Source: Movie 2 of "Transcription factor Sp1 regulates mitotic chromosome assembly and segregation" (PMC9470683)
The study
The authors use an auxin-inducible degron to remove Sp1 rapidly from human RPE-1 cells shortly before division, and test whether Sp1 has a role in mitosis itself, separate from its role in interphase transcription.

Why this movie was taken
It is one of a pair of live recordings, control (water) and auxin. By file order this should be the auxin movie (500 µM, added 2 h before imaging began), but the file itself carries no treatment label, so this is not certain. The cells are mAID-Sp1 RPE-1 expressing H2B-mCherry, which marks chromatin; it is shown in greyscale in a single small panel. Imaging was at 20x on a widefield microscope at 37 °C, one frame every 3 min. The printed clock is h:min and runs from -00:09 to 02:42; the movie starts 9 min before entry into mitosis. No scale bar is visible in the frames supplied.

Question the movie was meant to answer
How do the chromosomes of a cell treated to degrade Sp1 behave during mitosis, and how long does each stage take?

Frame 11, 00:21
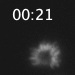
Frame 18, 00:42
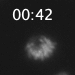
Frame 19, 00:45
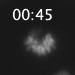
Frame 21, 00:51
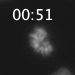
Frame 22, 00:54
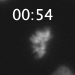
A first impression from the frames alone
The delay may lie almost entirely before a plate forms, not between plate and anaphase. Seen: the first compact edge-on bar appears at 01:51 and two masses are apart at 02:12, about 21 min later. The notes give the water-treated cell a plate at 00:15–00:18 and separation at 00:51, about 33–36 min. Once a bar is visible, this cell is therefore no slower than the control, and separation to decondensation was also similar. Inference: if this is the auxin cell, the slow step would be making attachments or building and orienting the spindle, with APC/C activation and separase working normally afterwards. Caveat: an aligned plate viewed face-on at 01:24–01:42 would move plate formation earlier and lengthen the plate-to-anaphase interval. One cell of each kind.

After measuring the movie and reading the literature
Where this cell's mitotic delay falls is unclear
One cell made to lose Sp1 took far longer than one control cell to separate its chromosomes, but because its chromosome array keeps changing its apparent angle to the camera, the movie cannot show whether most of the lost time came before or after the chromosomes lined up.

What is missing comes first. Placing a delay before or after plate formation needs depth, spindle poles or kinetochores, and many cells. This is one flat movie of one auxin cell, with one control cell. Its identity is secure: its frames are those of Fig 3b.

The reader's clock times are right. The sharp bar appears at 01:51 and two masses at 02:12; in the control, the bar appears at 00:15 and separation at 00:51. On that criterion all of the 81 min excess lies before the bar.

The weakness is the criterion. A metaphase plate looks like a bar only edge-on. The control stays edge-on from 00:15 to 00:48. The auxin cell's array narrows to an aspect ratio of 1.62 at 00:54, opens to a disc at 01:12-01:42, closes to 1.99 at 01:51, and opens again to 1.47 by 02:06, before anaphase. Over 00:39-02:06 its long axis stays at control-plate length while its short axis swings between 15 and 29 px. From 00:51 its outline is as compact as the control plate in every frame. A tilting plate would do this, though the tilt is inferred.

Some measurements oppose that reading. The 00:54 peak falls short of the control plate's minimum of 1.77. The centre hollows again to 0.57 at 01:24, arms project, and neither length nor solidity can tell a face-on plate from a filled rosette. I put a plate or near-plate well before 01:51 at about 55%.

The split is therefore open: +39 min before and +42 after if aligned by 00:54, +96 and -15 if only at 01:51. What is secure is narrower. The ring stays hollow to 00:30 instead of 00:09, and the array is still a horseshoe at 00:48, so at least about 36 min were lost before any plate in this cell.

Normal APC/C and separase afterwards is untested. Sisters part, but the masses draw closer (17 to 14 px, against 17 to 33 px in the control) and end as a continuous-looking U; tilt may contribute.

The paper already places the delay between breakdown and anaphase in 40 cells per treatment and suspects monopolarity and misalignment. It does not divide that interval, and this cell, at 132 min against a mean near 69, cannot do so for it. Condensin loss gives a similar checkpoint-dependent delay (PMC2730017). The lasting point is methodological: first edge-on bar is an orientation-dependent clock.

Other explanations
1. Reader's claim: no plate until 01:45-01:51, then prompt anaphase. For: 21 min bar-to-separation; aspect ratio never reaches control values earlier; hollow, spiky array at 01:15-01:36; the paper suspects monopolarity. Against: near-bar and plate-like compactness from 00:51-00:54; reversible shape changes. About 25%.

2. Monopolar spindle, or a bipolar one that collapsed: rosette, gathering at 00:54, rosette again, bipolar at 01:51. For: the authors' own reading of Fig 3b; Eg5 inhibition at metaphase collapses RPE-1 spindles (PMC9393730). Against: no pole marker. If 00:54 was not a plate this is a version of rival 1; if it was, a plate was lost. About 20% beyond rival 1.

3. An unusual cell: 132 min against a population auxin mean near 69 min (Fig 3d, read off bars). Very likely true as well, so its stage split cannot stand for Sp1 loss.

4. Clock text, neighbour or focus artefact: excluded for the main shape changes.

5. Normal APC/C and separase after the plate: no reporter, untested. Two masses form, but their centre distance goes 17-17-15-14 px over 02:12-02:21 against 17-28-32-33 px in the control's first 9 min, and the file ends with one continuous-looking U. A tilted division axis could shorten the distance too.

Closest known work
Nearest: PMC9470683 (source, opened): same cell and same delay, placed between breakdown and anaphase and linked to apparent monopolarity and misalignment. Left as new: only the split at plate formation, which this movie cannot supply.

PMC2730017 (passages opened): SMC2 depletion in HeLa H2B-GFP gives a MAD2-dependent prometaphase/metaphase delay with apparently slow attachment, then anaphase; different protein.
PMC5868952 (passages): rapid SMC2 loss in chicken DT40 arrests in prometaphase, exit without segregation; stronger.
PMC2686716 (passages): NuMA loss in HeLa prolongs prometaphase and cells seem to complete mitosis; different protein.
PMC11494776 (passages): RPE-1 CENP-C mutant with reduced Aurora B activity has delayed breakdown-to-anaphase and unaligned chromosomes; not Sp1.
PMC5832872 (passages): separates rosette, congression, equatorial ring and bi-orientation using markers absent here.
PMC5431351 (passages): LIC2 loss tilts metaphase spindles >20 deg in over 40% of cells; relevant to tilt only.
PMC9393730 (passages): Eg5 inhibition collapses metaphase spindles in RPE-1.

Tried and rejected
First segmentation merged the neighbour in frames 41-48; not used there. Long-axis length as plate against rosette: weak, early rings are only 1-3 px longer. Centre brightness: 0.57 at 01:24 goes against a plate but there is no face-on control plate to calibrate it. Solidity: tells the control's ring from its plate with overlap, supports compaction from 00:51, but cannot exclude a filled rosette. It also went against a plate as early as 00:39-00:48 (horseshoe, 0.83-0.86 at 00:42-00:48). Clock-text clipping as cause of the 00:54 peak: rejected. Daughter distance after 02:21 not measurable (overlap, text). Searches for other Sp1 stage timing found only the source.

